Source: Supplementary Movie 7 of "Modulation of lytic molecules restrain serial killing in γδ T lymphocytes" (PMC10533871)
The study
The authors expand Vγ9Vδ2 T cells from human donor blood with zoledronate and IL2, put them in microwells with tumour cells, and follow single cells by time-lapse microscopy to see whether and how they kill.

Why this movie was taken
It belongs to the larger-well experiments (350 µm wells, nominally about 20 targets and 5 T cells per well), where each T cell can meet several targets. Targets are A498 kidney carcinoma cells with a two-part reporter, both parts normally in the cytosol and kept out of the nucleus. Granzyme B cleavage lets mCherry (red) enter the nucleus; caspase-8 cleavage (death receptor route) lets GFP (green) enter. T cells are unlabelled; numbered coloured dots mark tracked ones. Panels appear to be overlay, transmitted light, and fluorescence. Imaged every 3 min with a 10x objective; clock 00:00:00 to 16:00:00 (h). Playback speed may vary. The text uses day-4 T cells in these wells; whether the phosphoantigen HMBPP was added here is not stated.

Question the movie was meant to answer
Over 16 h, what does each tracked T cell do to the targets it meets, and if a target dies, by which route?

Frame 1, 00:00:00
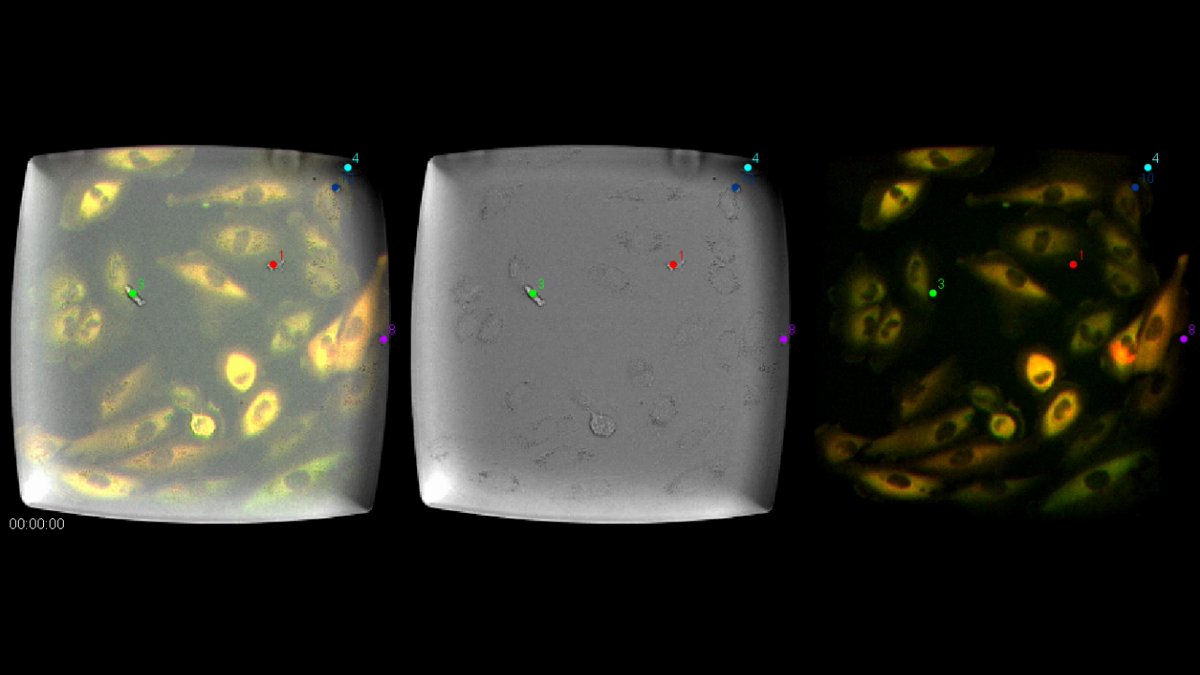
Human Vγ9Vδ2 T cells share a well with A498 kidney carcinoma cells, and each crawling T cell can test several targets in turn. From other work, the γδ receptor senses phosphoantigen bound inside the target through butyrophilins (BTN3A1 with BTN2A1), and receptors such as NKG2D add stress signals. An engaged T cell can release perforin and granzyme B at the synapse, usually a fast route, or use FasL or TRAIL to trigger caspase-8, usually a slower one. The reporter separates these: granzyme B frees mCherry to enter the nucleus, and caspase-8 frees GFP.

At the start, neither protease has left a clear mark. Nearly all targets are spread and attached, and their nuclei stand out dark against cytosol holding both reporters. Brightness varies between cells, probably from expression level and cell thickness, so nuclear entry matters more than intensity. One target near T cell 8 has concentrated mCherry beside a still-dark nucleus, perhaps reporter accumulated in lysosomes, which is not a granzyme B hit. A rounded target lower in the well could be dividing, poorly attached or stressed.

T cell 3 is elongated, as migrating lymphocytes are, and lies against or close to a small target. T cell 1 is in a gap between targets, while 4, 8 and 10 mark the well's edge. A still frame cannot show whether any contact is a synapse.

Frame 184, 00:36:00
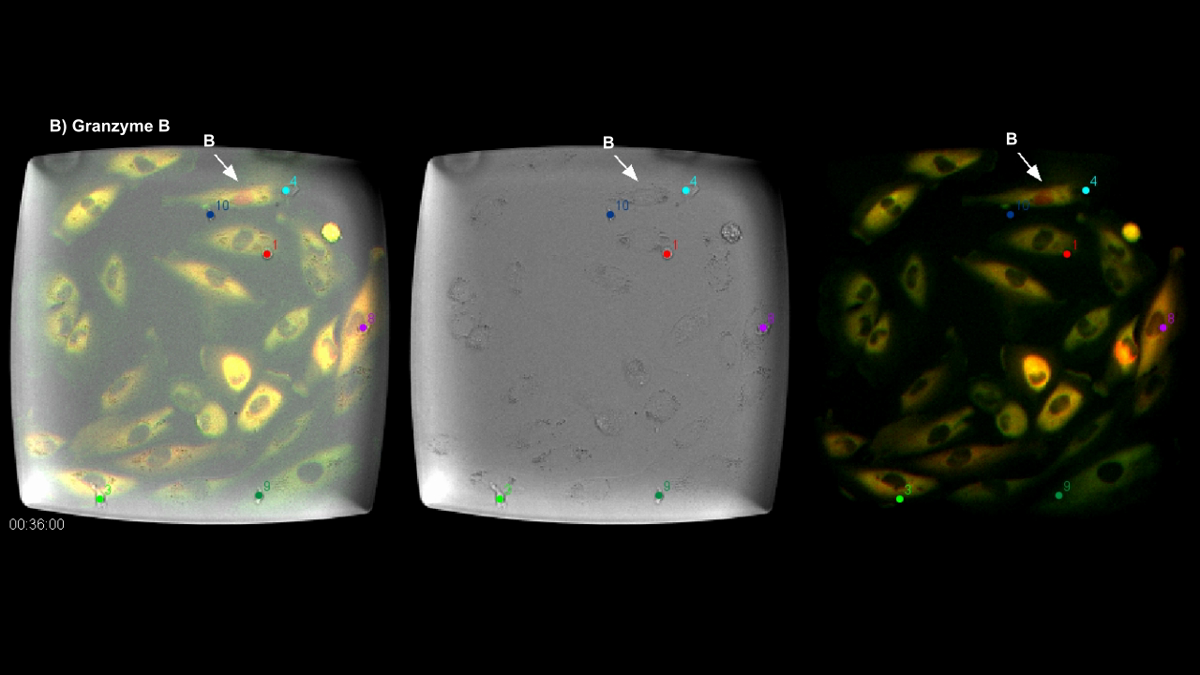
Granzyme B is now acting inside two targets. In target A, beside T cells 4 and 10, mCherry is in the nucleus by 12 min; by 18 min the cell has torn inward with ragged protrusions, and by 27 min it is a compact ball. Perforin-delivered granzyme B probably activated executioner caspases, which collapse the cytoskeleton. The ball's brightness is mostly cytosol packed into less area, so its nuclear signal is no longer readable.

Target B's nucleus was still dark at 30 min, takes up mCherry by 33 min with almost no GFP, and holds more by 36 min while the cell remains spread: cleavage precedes collapse. T cell 10 crossed B at 24 to 27 min and lingers at its far edge, whereas 4 has settled against its near end, so either or both could have delivered the hit.

Contact alone does not suffice: T cell 3 left its neighbours unmarked, and the targets beside 1 and under 8 keep dark nuclei. The lower rounded target has flattened, which favours late attachment over dying.

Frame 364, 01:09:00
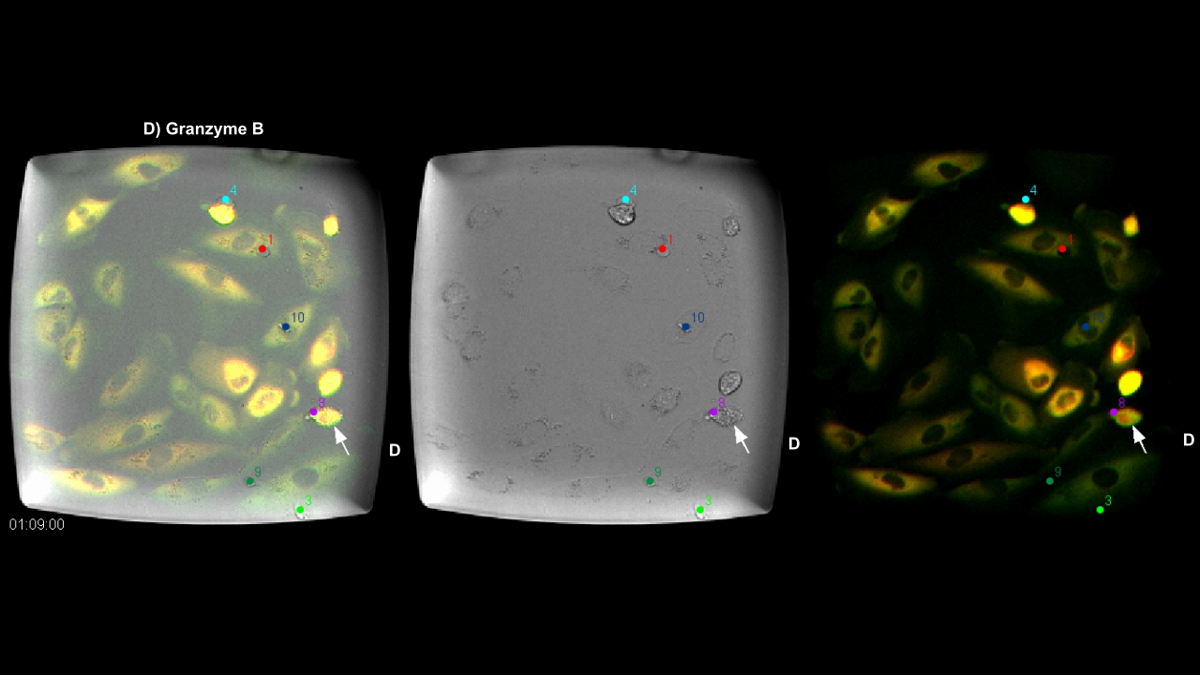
T cell 8 now appears to kill two targets in succession by the granzyme B route. The target beneath it, C, still had a dark nucleus at 36 min despite long contact; mCherry starts entering at 39 min and is clear by 42 min, without matching GFP entry. By 45 min C has collapsed and blebbed, and by 51 min it is a smooth ball. The slow step is therefore before cleavage, probably recognition and granule release.

T cell 8 stays on the corpse, bridging it to neighbour D, whose nucleus contains mCherry by 66 min. D contracts by 69 min with 8 at its edge. A second hit within about half an hour suggests 8 kept granules in reserve.

B collapsed by 42 min; T cell 4 remains attached, while 10 touched it again at 39 min, so the killer is unresolved. T cell 10 then visits two targets, and 1 holds its own, without nuclear reporter entry: contact outnumbers lethal delivery.

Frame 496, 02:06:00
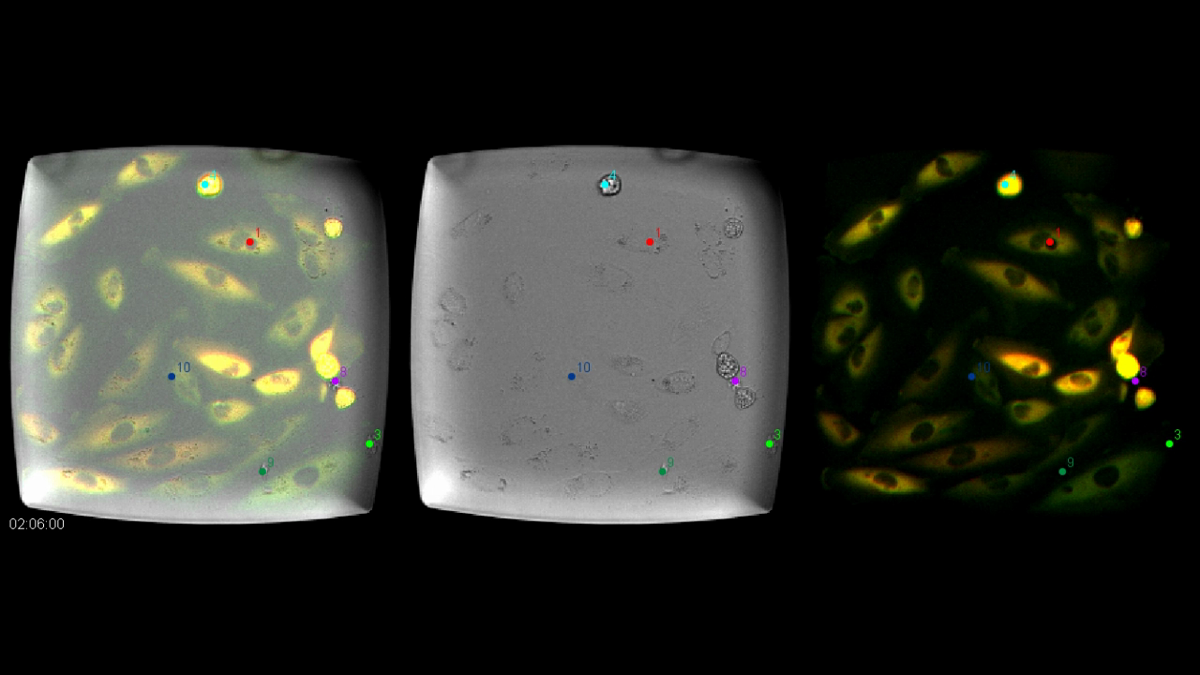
The killing pauses here: D completes its collapse, but no other target shows clear nuclear reporter entry. By 01:21 D has rounded into a compact body, in line with granzyme B cleavage preceding collapse. The corpses beside T cells 4 and 8 still hold bright reporter an hour on, so their membranes have probably not ruptured, as in apoptosis before secondary lysis.

T cell 8 stays wedged between corpses C and D, and 4 stays with its corpse, shifting from one side of it to the other. In other cytotoxic lymphocytes, target contraction helps trigger release; here collapse has not freed either cell, which probably delays their next search.

T cell 1 holds its target throughout, yet that nucleus stays dark. T cell 10 instead moves on, crossing a bright target at 01:54 and reaching another by 02:06, sparing both so far. Weak activating signals or few ready granules could explain either behaviour. Two central targets elongate and spread, consistent with viability.

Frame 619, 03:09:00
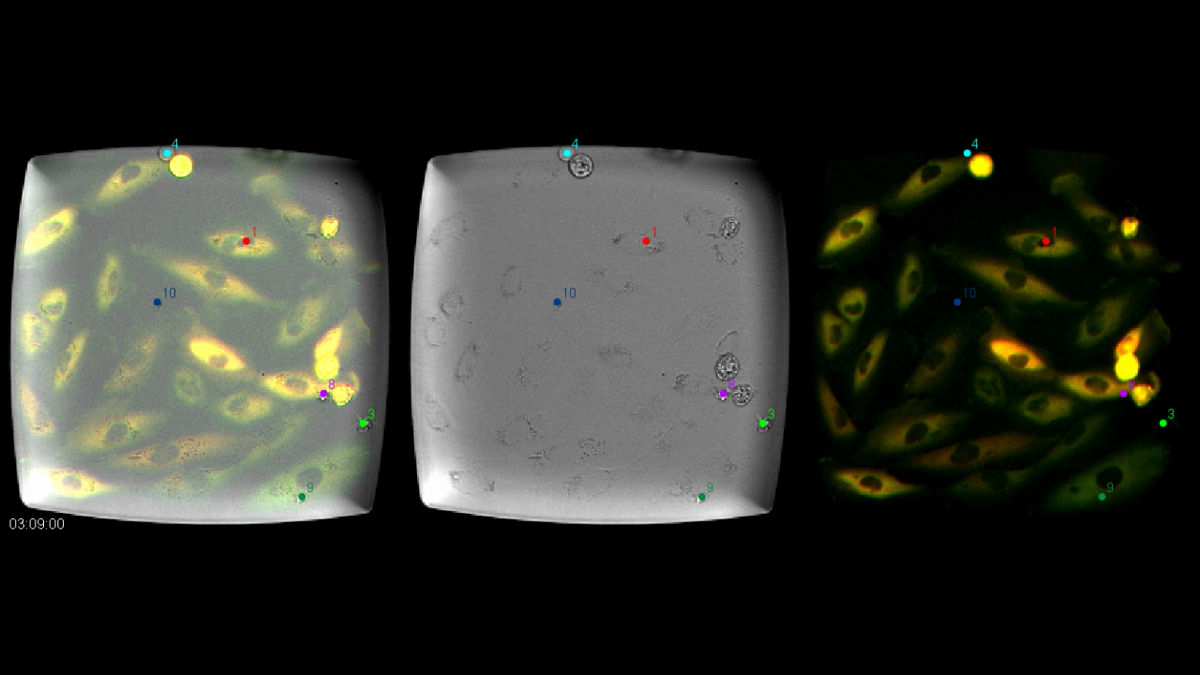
Granzyme B killing stays paused, but T cell 1 is probably starting to trigger caspase-8 in the target it holds. That nucleus is still darker than its cytosol, yet its GFP creeps from roughly half the cytosolic level around 02:00 to about two thirds by 03:09, while nuclear mCherry stays near a third and the nucleus of the target below stays dark. The rise is small, so it is a hint rather than a clear mark. T cell 1 occupies a dark pocket beside the nucleus, displacing cytosol from above, below or within a fold, so access is close and long.

The other T cells differ in how they spend the hour. T cell 10 patrols, lingering about 12 min among targets at the well's far side, then running along the edge and back to the centre at roughly 10 to 15 µm/min, typical of migrating lymphocytes. Its brief contacts probably never mature into killing synapses. T cell 9 also roams over a large target, sparing it.

T cell 4 leads as its corpse shifts some 25 µm to the wall, probably towing it by a persistent adhesion, and then rounds into a smooth sphere. T cell 8 stays at its corpses, where a neighbour has stretched toward it with a dark nucleus.

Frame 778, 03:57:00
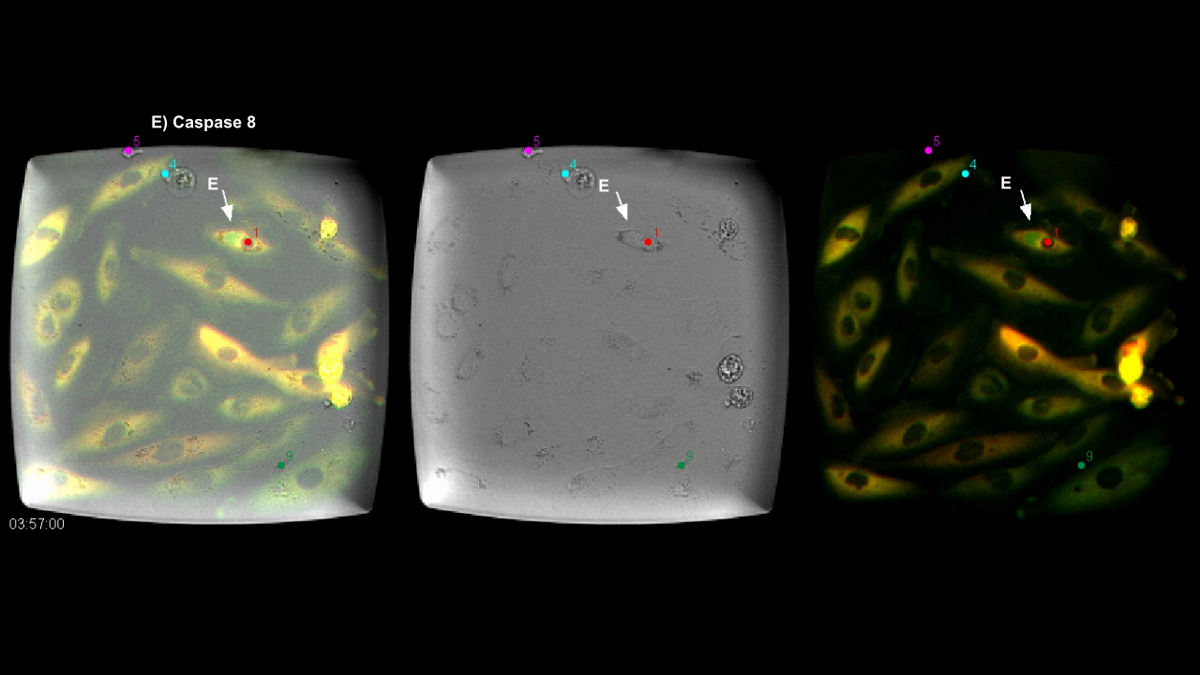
T cell 1 has engaged the death receptor route in its target, E. GFP in E's nucleus climbs through the interval, clear from about 03:18 to 03:24 and level with the cytosol by 03:36, while mCherry lags behind it, so caspase-8 is cutting its reporter without matching granzyme B activity. FasL or TRAIL on T cell 1 is the probable trigger, since it has held E for more than two hours. E remains spread, unlike the granzyme B targets that collapsed within minutes, perhaps because its executioner caspases are still inhibited.

The T cell population itself turns over. T cell 4, a swollen sphere on B's corpse, is replaced at 03:18 to 03:21 by two smaller cells, 4 and 5, so it has almost certainly divided. T cells 3 and 8 instead bleb raggedly and by 03:24 to 03:30 become small round bodies that no longer crawl, so both have probably died, 8 beside the corpses of C and D. What killed them is not shown.

B's corpse loses its reporter between 03:48 and 03:54 but persists as a granular ghost: its membrane has probably ruptured, as in secondary lysis, about three hours after collapse. T cells 9 and 10 keep roaming, leaving no new nuclear entry.

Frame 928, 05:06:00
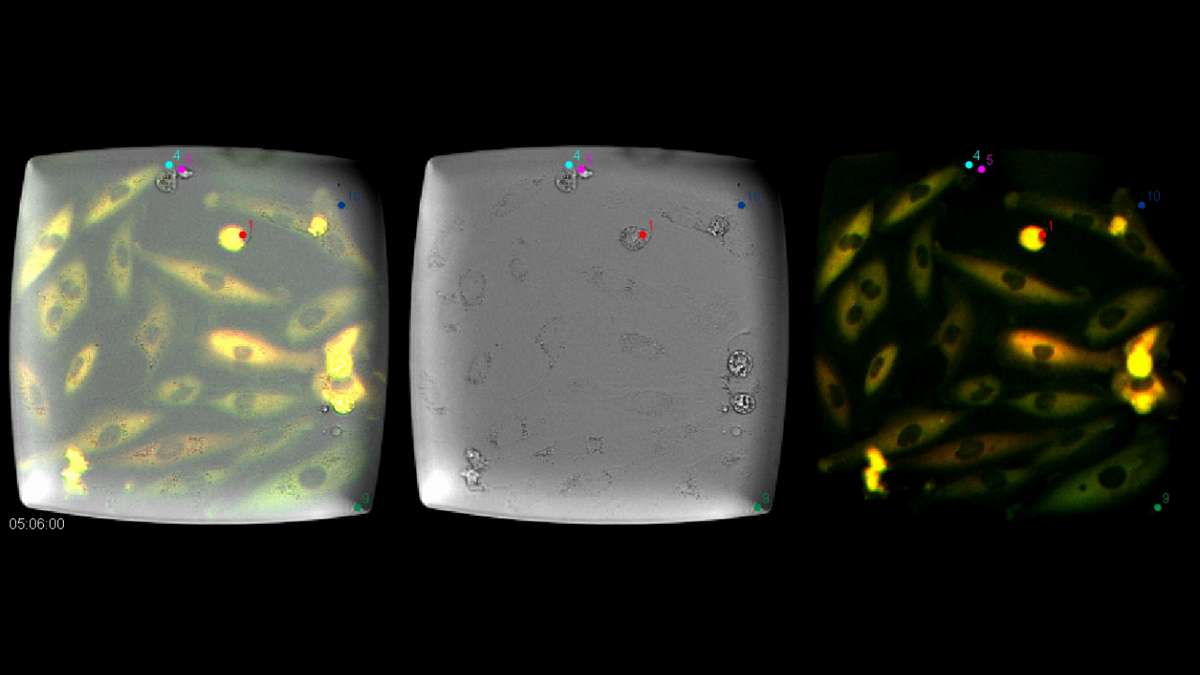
T cell 1's death receptor attack now runs to completion. E's nuclear GFP stays well above mCherry until collapse, so caspase-8 remains the dominant reported protease. E draws in its edges from about 04:15 to 04:21 and is a ball by 04:24, about an hour after nuclear GFP became clear, against minutes after mCherry entry in the granzyme B targets. In NK cell attacks, caspase-8 likewise builds gradually while granzyme B switches on abruptly (PMC5216932). E's collapse is still abrupt, as expected when executioner caspases fire past a threshold. T cell 1 holds the corpse at 05:06.

A corner target without a tracked T cell beside it is probably dividing. Between 04:12 and 04:15, while it is still spread, both reporters fill its nucleus equally, as when the nuclear envelope breaks down; a single protease would have moved one more than the other. It rounds by 04:24, pinches by 05:00 and is a two-part body by 05:06. Double cleavage could look similar at first, but the pinching favours division.

T cell 8's remains lie motionless by its corpses, and the neighbour there keeps a dark nucleus. T cell 5 joins 4 at the ghost, while 10 and 9 roam on.

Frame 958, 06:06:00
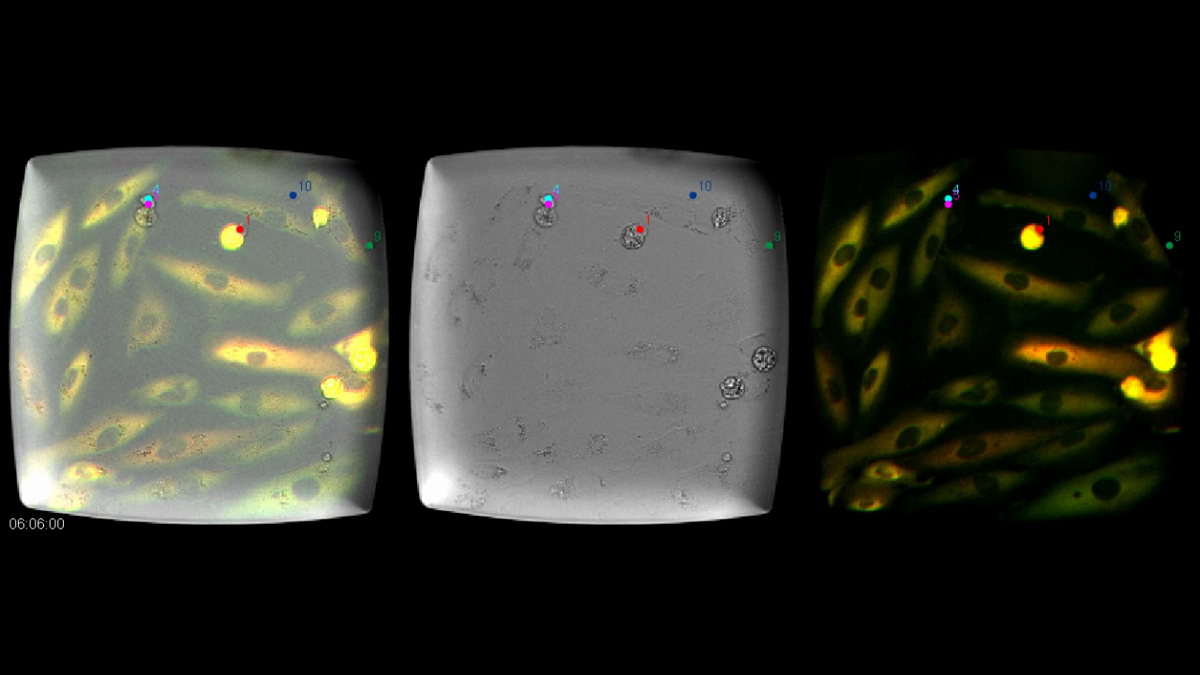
The corner target completes its division. Its two-part body loosens from 05:18, shows two dark nuclei by 05:48, and by 06:06 two adjoining daughters are spreading where one cell stood, which a corpse would not do. Equal entry of both reporters into a spread cell's nucleus is therefore a mark of mitosis here, and reporter location says nothing about either protease until the envelope closes again. Target growth continues beside killing.

No spread target gains clear nuclear mCherry or GFP. T cell 1 remains on E more than 1.5 hours after collapse, and 4 and 5 stay at the ghost, so even a ruptured target can retain T cells, probably by residual adhesion. T cell 9 pauses beside the corpse pair C and D at about 05:24 to 05:36, then leaves along the wall; 10 visits several targets, sparing each.

The neighbour touching the corpse pair shifts with it, yet its nucleus stays dark, showing no protease delivery. With T cell 8 no longer moving there, nothing tracked is attacking it. C and D keep their reporter about five hours after collapse, so membrane rupture varies widely in timing.

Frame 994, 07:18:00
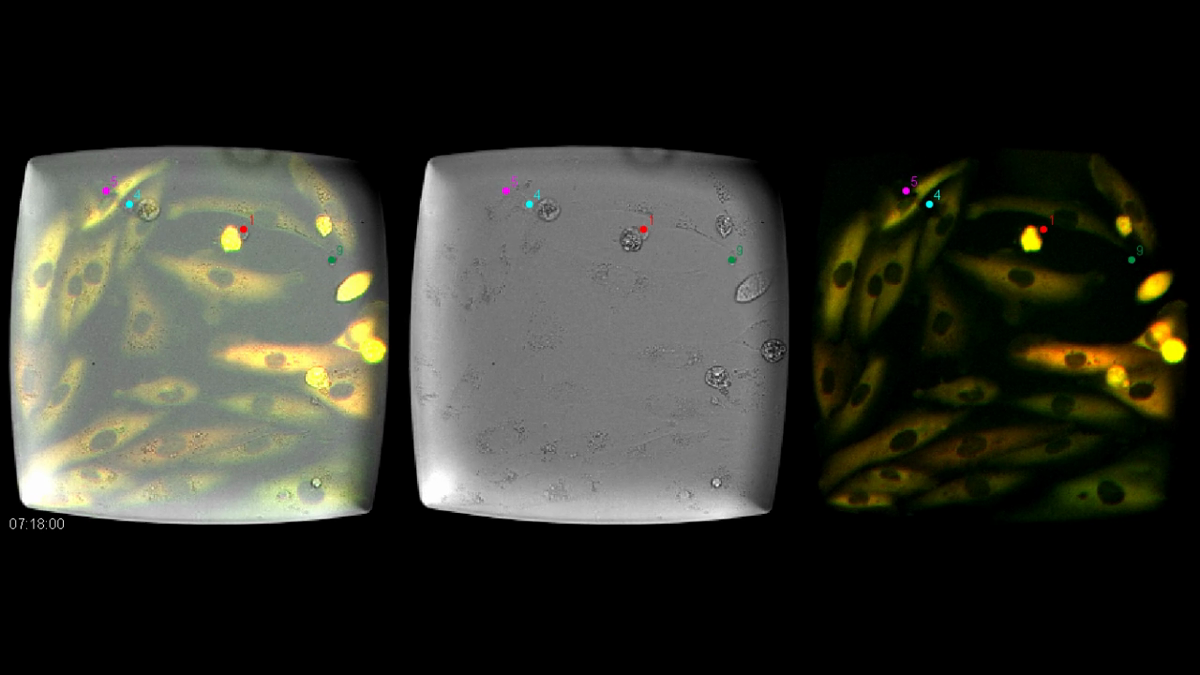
A target near T cell 9, called F here, is probably entering mitosis. Its nucleus is dark until 07:06; at 07:12, while the cell is still spread, both reporters fill it to the level of the cytosol, as when the nuclear envelope breaks down. By 07:18 it has drawn in to a smooth, lens-shaped body without the blebs and granules of the corpses. T cell 9 has lingered around its upper end since about 06:30, but a granzyme B hit should move mCherry ahead of GFP, as in B and C, so a hit is less likely. Two daughters respreading would settle it.

T cell 5 leaves the ghost by 06:30 for nearby targets, while 4 stays at its edge, so release from a corpse varies even between probable sisters. T cell 1 still holds E nearly three hours after collapse. The neighbour that had curled around D, near T cell 8's remains, respreads with a dark nucleus, supporting survival. T cell 10 crosses it around 06:54 without leaving a mark.

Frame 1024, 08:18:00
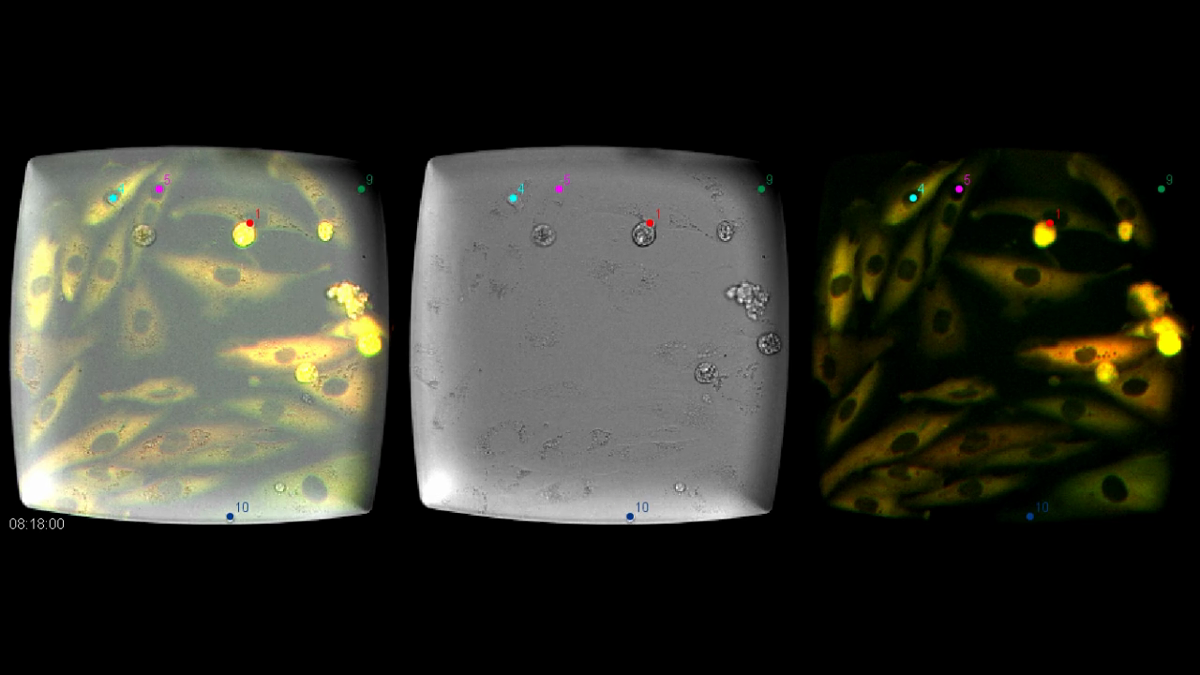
F stays in a long rounded phase and is now probably in cytokinesis rather than dying. It is nearly spherical by 07:36 and shows only small peripheral blebs from 07:48 to 08:06, then blebs vigorously at 08:12, and by 08:18 a thin, dim sheet is starting to spread beside the reporter-filled blebs. An hour of smooth rounding after its nucleus filled with both reporters fits metaphase; the granzyme B targets blebbed within minutes of mCherry entry. Strong blebbing is common when anaphase and cytokinesis strain the cortex, and a new spreading sheet is not what a corpse makes. Two nuclei are not yet distinct, so death during mitosis stays possible. T cell 9 moved off by 07:36.

T cell 4 finally frees itself from the ghost between 07:48 and 08:18, moving onto a neighbour, so prolonged attachment is reversible. T cell 5 lingers on a narrow target and 10 reappears at the lower wall without clear nuclear entry nearby, while 1 still holds E nearly four hours after collapse.

